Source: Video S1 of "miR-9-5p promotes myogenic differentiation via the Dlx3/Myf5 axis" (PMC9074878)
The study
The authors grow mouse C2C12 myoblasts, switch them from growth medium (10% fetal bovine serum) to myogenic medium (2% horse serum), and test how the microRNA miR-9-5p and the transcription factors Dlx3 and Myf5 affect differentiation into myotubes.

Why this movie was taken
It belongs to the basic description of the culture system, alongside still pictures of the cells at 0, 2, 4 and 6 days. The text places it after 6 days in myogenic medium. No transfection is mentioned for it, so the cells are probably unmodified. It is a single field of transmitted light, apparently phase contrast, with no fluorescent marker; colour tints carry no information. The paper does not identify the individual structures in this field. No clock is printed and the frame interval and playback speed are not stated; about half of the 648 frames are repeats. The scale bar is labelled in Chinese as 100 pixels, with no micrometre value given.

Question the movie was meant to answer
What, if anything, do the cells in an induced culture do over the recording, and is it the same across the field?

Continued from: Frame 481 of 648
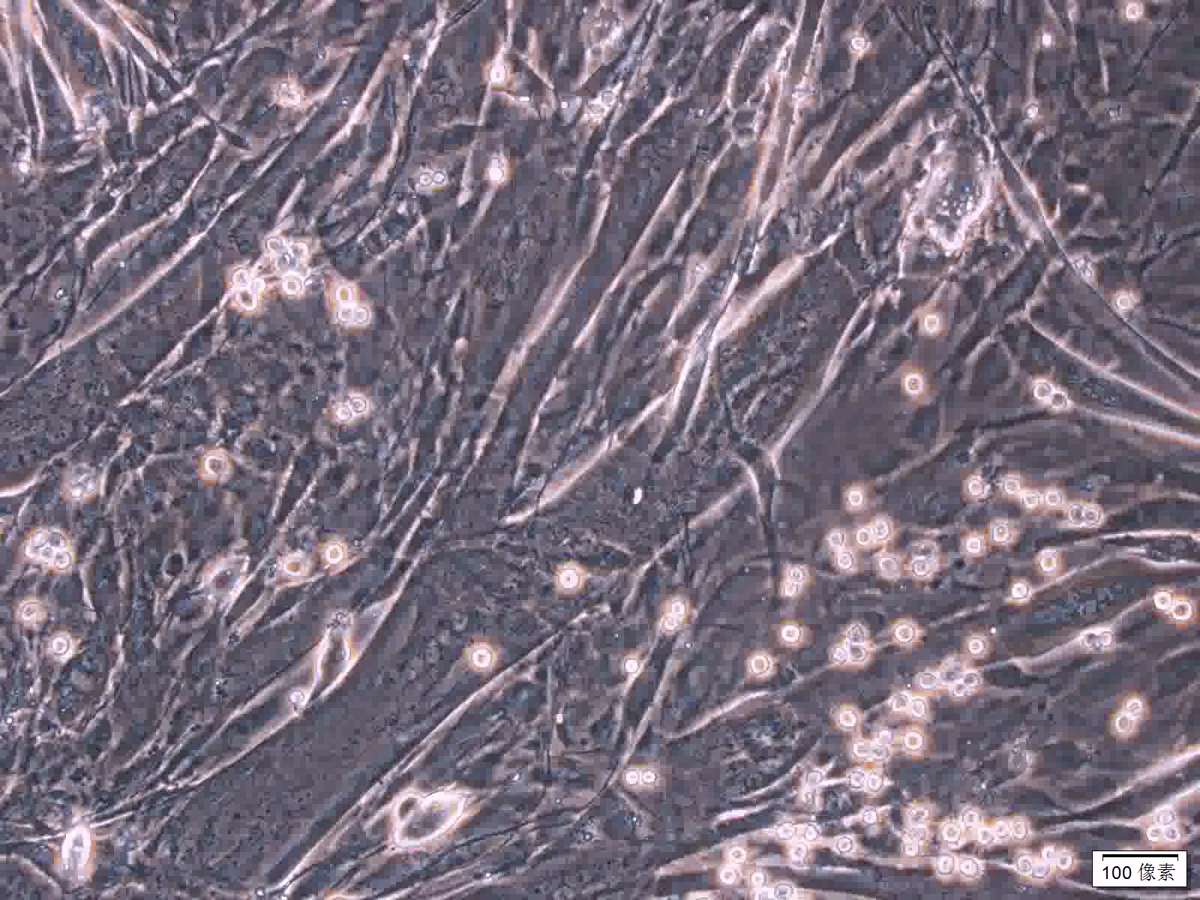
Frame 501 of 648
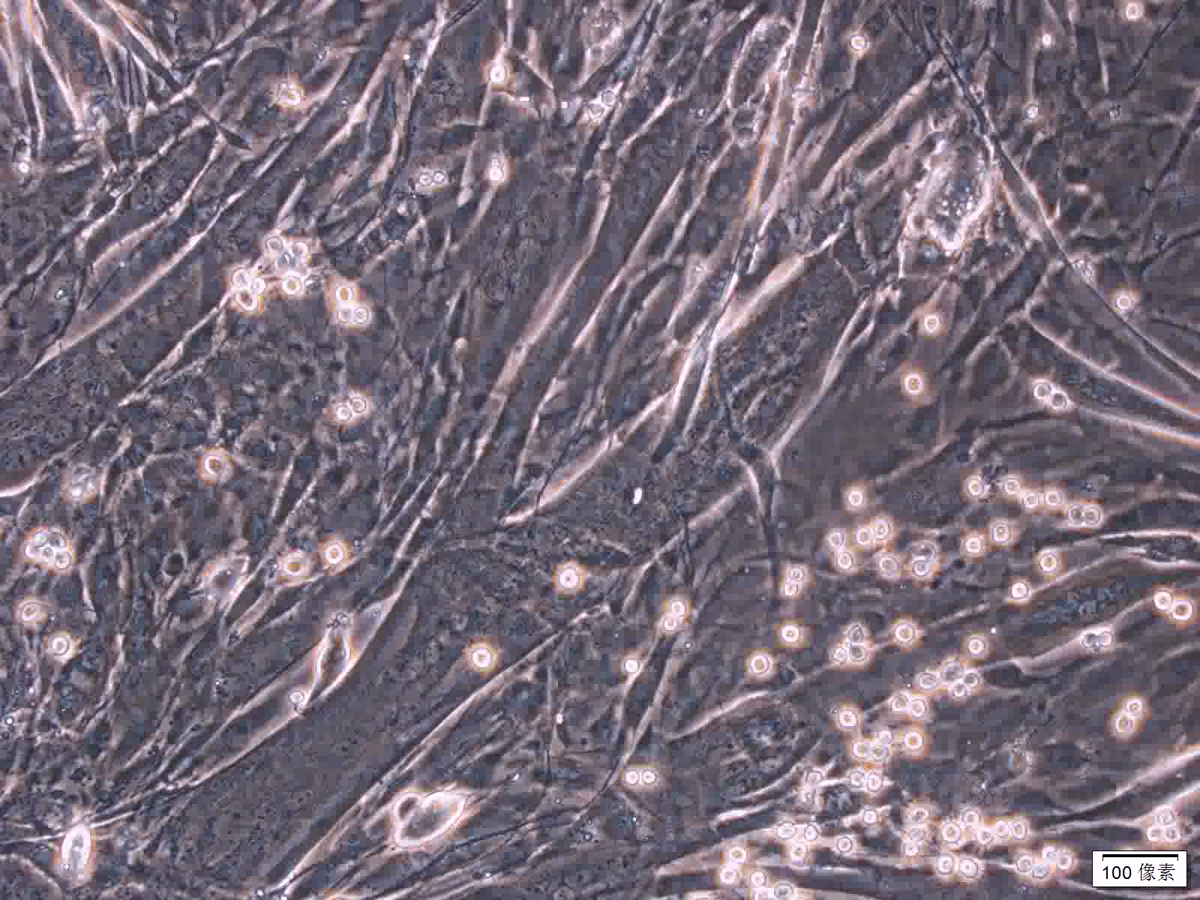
The central myotube relaxes, completes one more twitch and is shortened again at the close. Its riding round cells drop, rest low, rise, fall and are up once more, with the fleck moving against them. A rider seen high at two successive moments belongs to one contraction, since each twitch stays shortened for a little under half of its cycle.

The cell is no busier than before: the spacing of about ten frames is unchanged. No nerve is mentioned in this culture, so the trigger is probably intrinsic to the myotube or to cells linked with it.

Mature skeletal fibres lack the gap-junction coupling of heart cells and normally fire independently. Young cultured rat myotubes can be electrically interconnected (PMC5095645), so the small in-step movements of the narrow upper strap and the lower-left border could reflect shared excitation as well as mechanical pull.

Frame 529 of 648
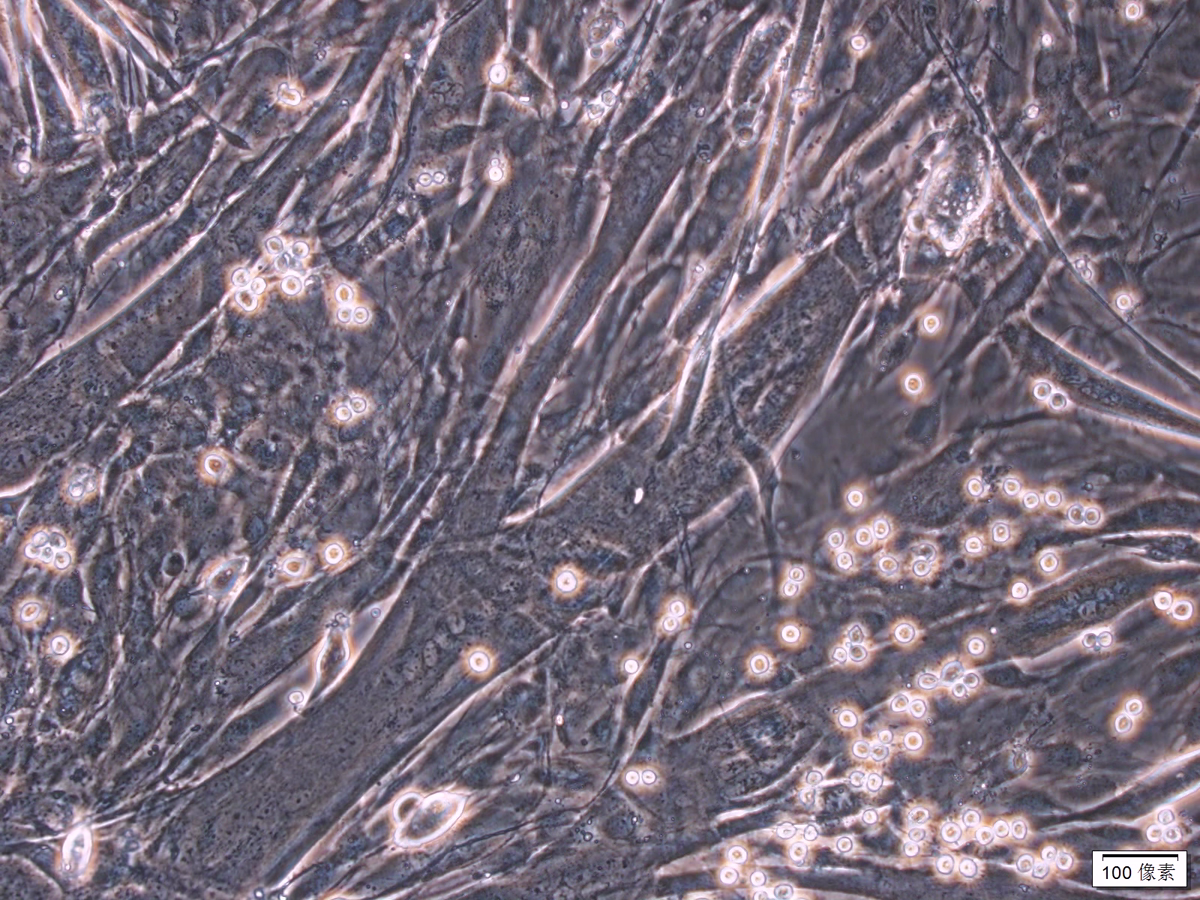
The central myotube completes the relaxation left open before, twitches twice more with full recovery, and rests at the close. Its riding round cells are pulled toward the upper end and released each time, against the opposite movement of the fleck and upper cytoplasm; round cells off the strap keep their places.

The rhythm is unchanged, so firing is regular and not intermittent here. Repeated full recovery at unchanged size argues against fatigue-like stiffening or loss of anchorage. Spontaneous depolarisation with SERCA clearing calcium between twitches would fit, though neither is measured.

Oval nuclei show again within the granular cytoplasm between and beside the riders, supporting fusion in the moving region itself; striations are not clearly resolved. The narrow upper strap and lower-left border still shift slightly with each beat.

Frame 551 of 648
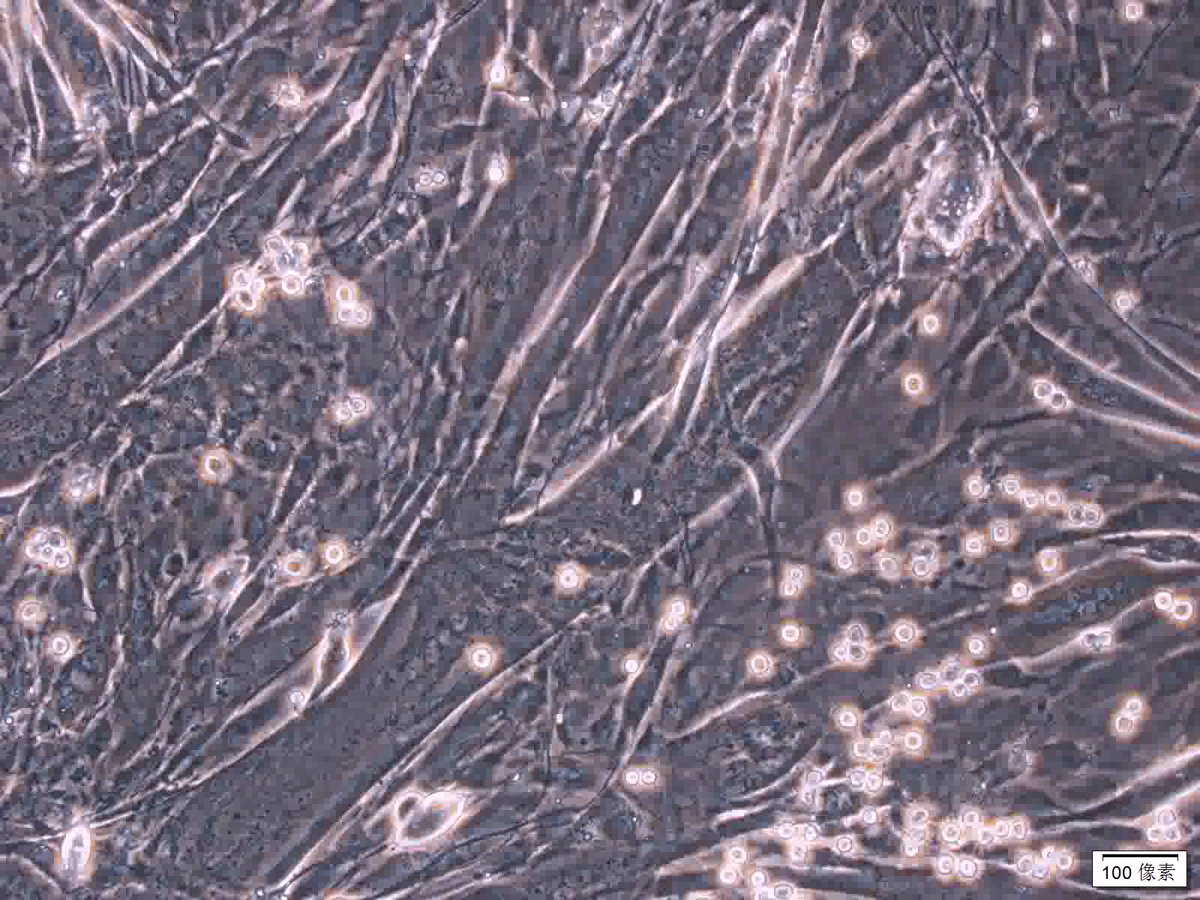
The central myotube twitches three times here, relaxing fully after the first two; the third is under way at the close. Its riding round cells are pulled together toward the upper end and released at the same spacing as before, so the beat has continued without a pause.

The fleck and upper cytoplasm move toward the riders at each pull. Both sides of the middle are drawn inward, as expected around a contracting zone, and movement fades toward the ends, where adhesions probably hold the myotube. Round cells off the strap stay put.

The narrow upper strap and lower-left border move weakly in step. Elsewhere change is slow and unrelated to the beat: on a slender cell in the upper-left part of the culture, a bright body has rounded up into a sphere by the close, perhaps a bleb or a cell pulling free.

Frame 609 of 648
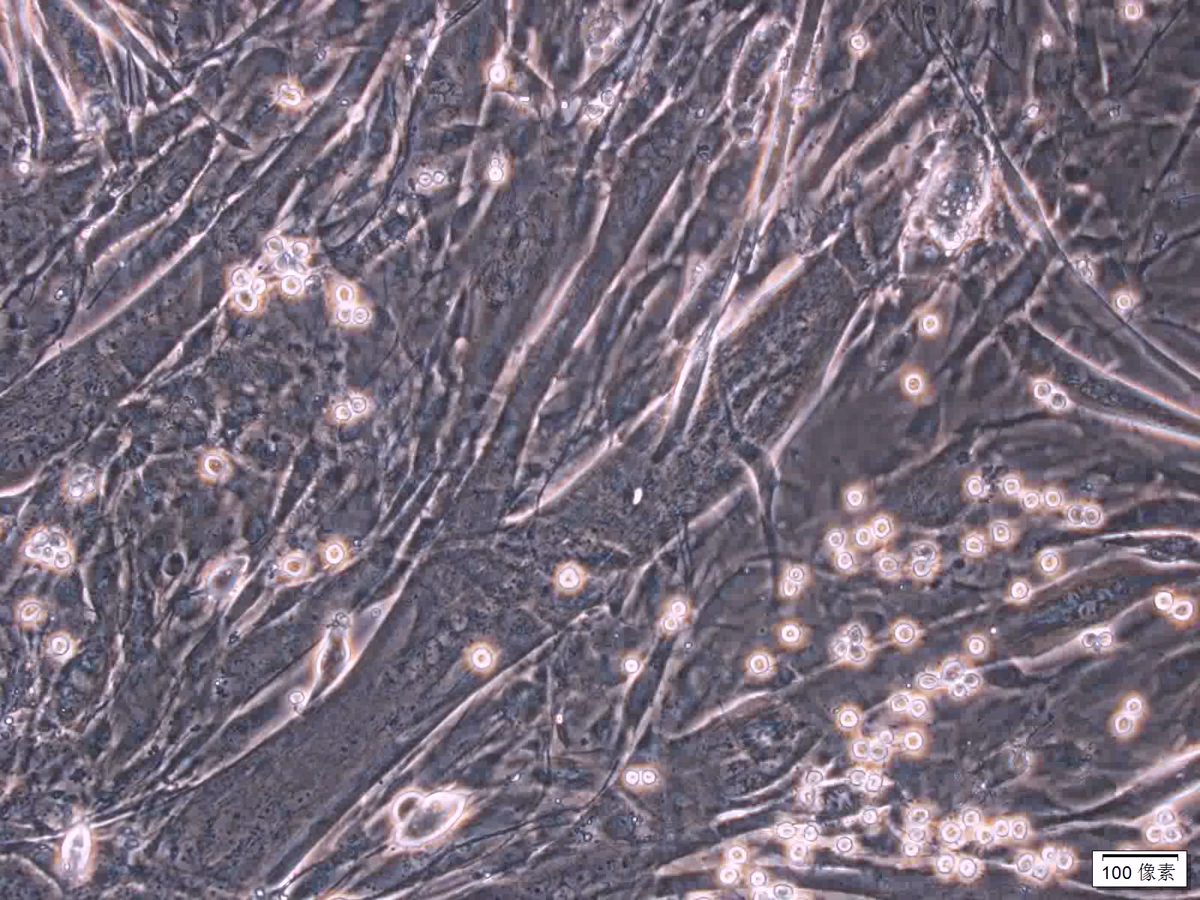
The central myotube relaxes, beats five more times with full recovery, and is shortened in a further twitch at the close. The riders fall to the low position between every pair of pulls, so there is no held contraction. Force is released each time, which means cytosolic calcium probably falls between beats, although it is not measured.

The riders keep nearly the same spacing when fully displaced, while the fleck moves toward them. The stretch carrying them is therefore moved almost as a unit by shortening above it. The low position remains rest, since the cell reaches the high one abruptly and leaves it more gradually.

The sharper image shows granular straps at the left edge and lower right, and neither moves with the beat, so extensive fusion does not imply culture-wide contraction. The narrow upper strap and lower-left border do move slightly in step.

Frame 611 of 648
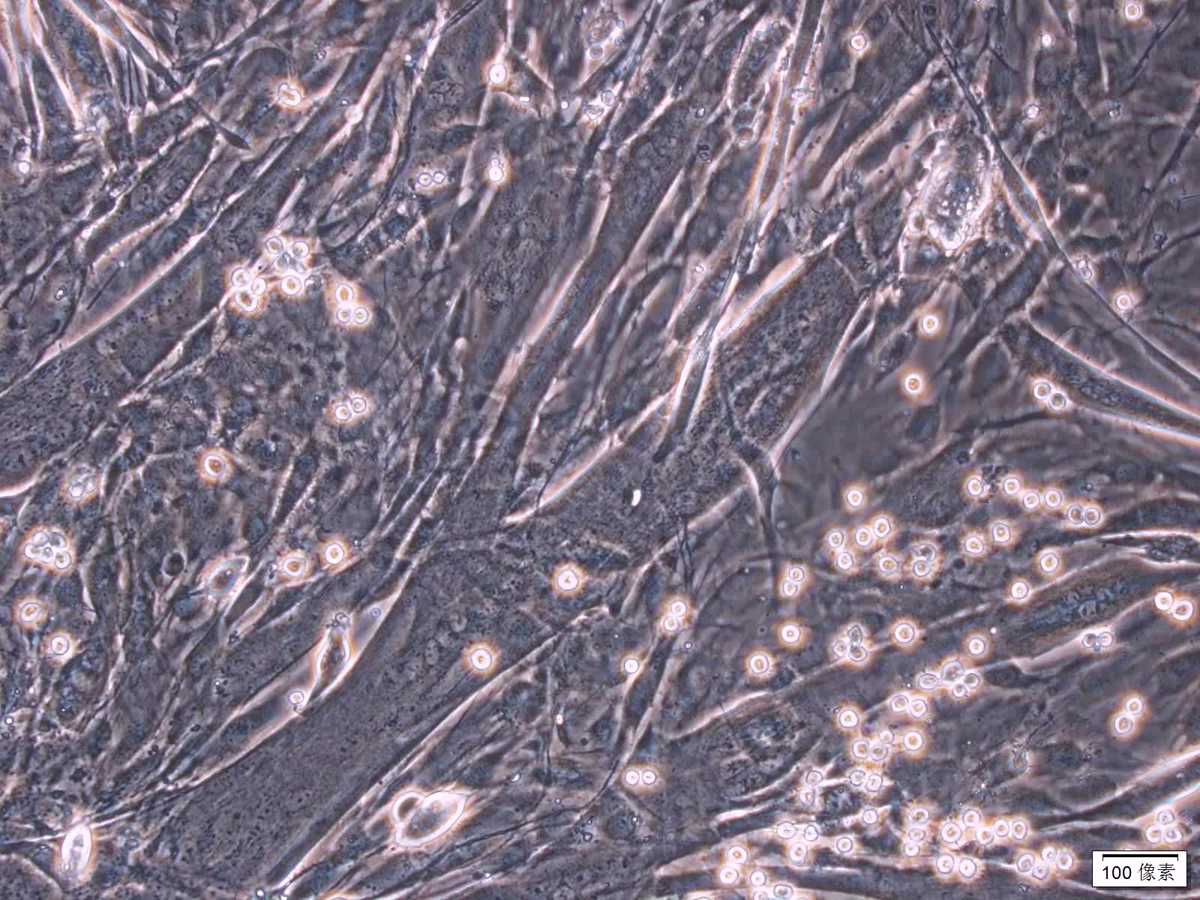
The central myotube begins to relax from the twitch just caught. Its upper cytoplasm starts back toward the upper end and the nearer rider drops most of the way to rest, while the lower rider has barely started. The fleck moves slightly further toward the lower end before its own return. The round cells off the strap stay put.

Relaxation is thus staggered along the cell, in the same order as in the twitch after frame 351: the riders come briefly closer together while the upper stretch lengthens. Tension probably falls first in the upper stretch, so the lower stretch, still pulling or recoiling more slowly, draws the middle toward itself. Uneven calcium clearance or elasticity would explain this; neither is measured.

The narrow upper strap and lower-left border begin to return at the same time. Other granular syncytia do not move.

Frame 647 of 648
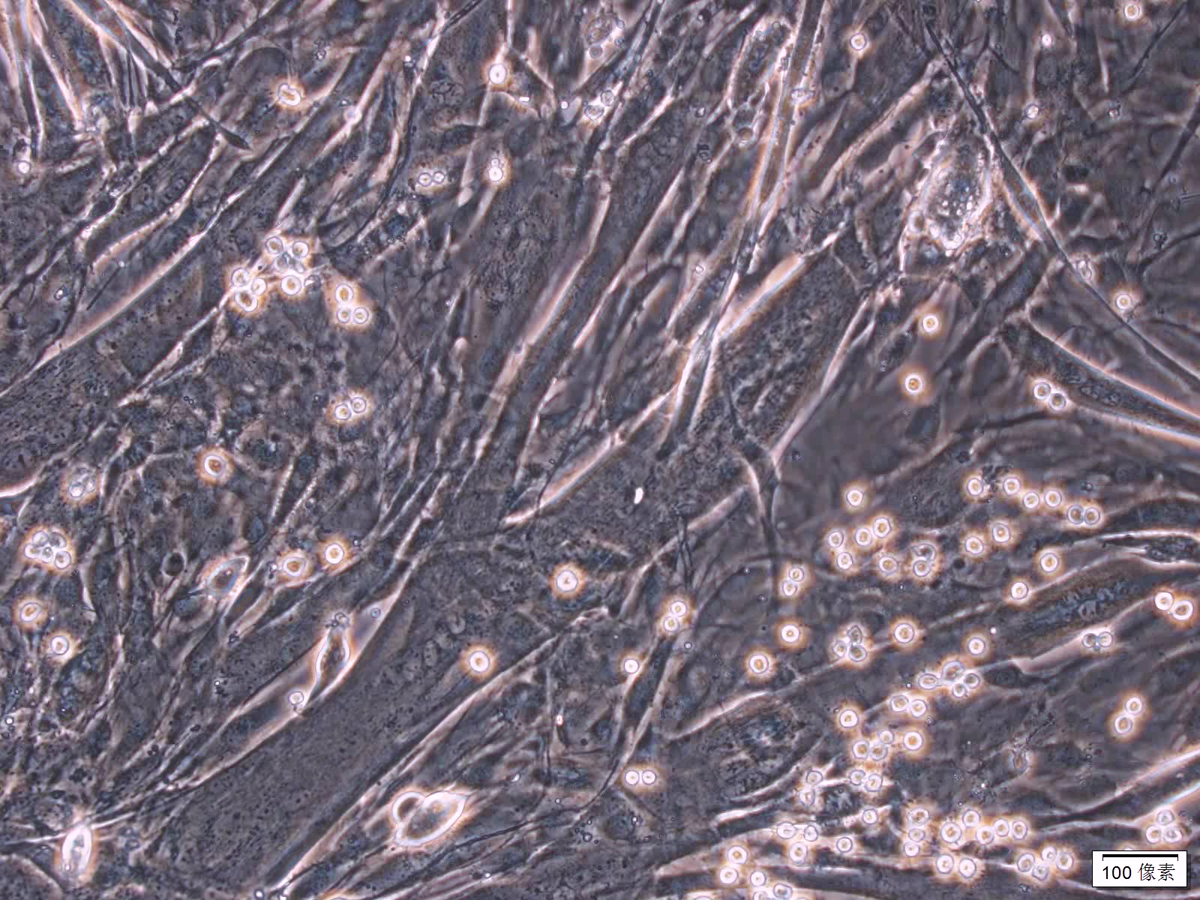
The central myotube finishes relaxing, twitches three more times with full recovery and is at rest at the end. As the riding round cells fall in each relaxation, the fleck and upper cytoplasm move back the opposite way, so the stretch between them lengthens, as expected when myosin has released and elastic recoil restores length. Round cells off the strap hold still.

The last beats are as large as the first. Over the recording this myotube has beaten without a visible pause, which suggests a stable intrinsic trigger, calcium handling able to keep up, and adhesions strong enough to return it to the same shape.

Contraction is uneven across the field. A narrow upper strap and the lower-left border move weakly in step, whereas fused straps at the left edge and lower right stay still. The bleb on the large phase-bright cell has persisted and enlarged.

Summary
Six days without mitogens has probably let these mouse myoblasts leave the cell cycle, align and fuse. Broad granular straps containing several nuclei lie among slender, probably unfused cells. The central myotube beats from the first frames to the last: about 66 twitches, one roughly every ten frames, with no pause. In each, two round cells riding on its lower half are pulled toward its upper end while its upper half and a bright fleck come the opposite way. The segment between fleck and nearer rider shortens by about 4% and recovers. Shortening is abrupt, relaxation slower and slightly staggered along the cell. Twitch size stays constant; the interval lengthens from about 9.5 to 10 frames by mid-movie and shortens slightly at the end. In other myotubes, calcium release starts myosin pulling, then SERCA reuptake and elastic recoil restore length; neither calcium nor voltage is measured here. A large phase-bright cell beside the strap slowly grows a bleb. No new fusion, division or detachment is evident.

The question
The movie answers this. One broad central myotube contracts rhythmically and relaxes; compare frames 349 and 351, or 3, 7 and 11. Opposed movement of its two halves, constant size and nearly still round cells beside it exclude stage drift. Activity is not the same across the field. A narrow strap in the upper part and the cells at the lower-left border move in step by about a third of the riders' travel, while fused straps at the left edge and lower right do not move with the beat. No stimulation is mentioned, so the beating is probably spontaneous. Striations are not clearly resolved, and without a time scale the rate in beats per minute is unknown. One field without an uninduced control cannot link contraction to differentiation.

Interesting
1. The myotube shortens in its middle and its ends are drawn out, and relaxation begins in the upper stretch while the lower one lags. This implies uneven sarcomeres, calcium clearance or anchorage. Confidence is high for the motion, low for the cause. Calcium imaging along the strap, then staining α-actinin and vinculin, would test it.

2. Two separate places move in time with the beat, yet similarly fused straps stay still. Cultured rat myotubes can fire together, perhaps through incomplete fusion (PMC5095645); mechanical pull is the alternative. Confidence is high for the synchrony, low for the cause. Calcium imaging, a gap-junction blocker, and cutting the cells between them would separate these.

3. The beat is as regular as a pacemaker's although no nerve is mentioned, whereas C2C12 myotubes under conventional conditions rarely contract robustly on their own (PMC4650824). Confidence in an intrinsic trigger is moderate. Tetrodotoxin, nifedipine and membrane-voltage recording would locate it.

4. The round cells are alike in size and often paired, yet none clearly divides. They could be dying myoblasts, reserve-like cells or even contaminants, and the blebbing cell is probably dying. Confidence in any identity is low. DNA and viability dyes, cleaved caspase-3, phospho-histone H3, Pax7 and microbial culture would distinguish these.

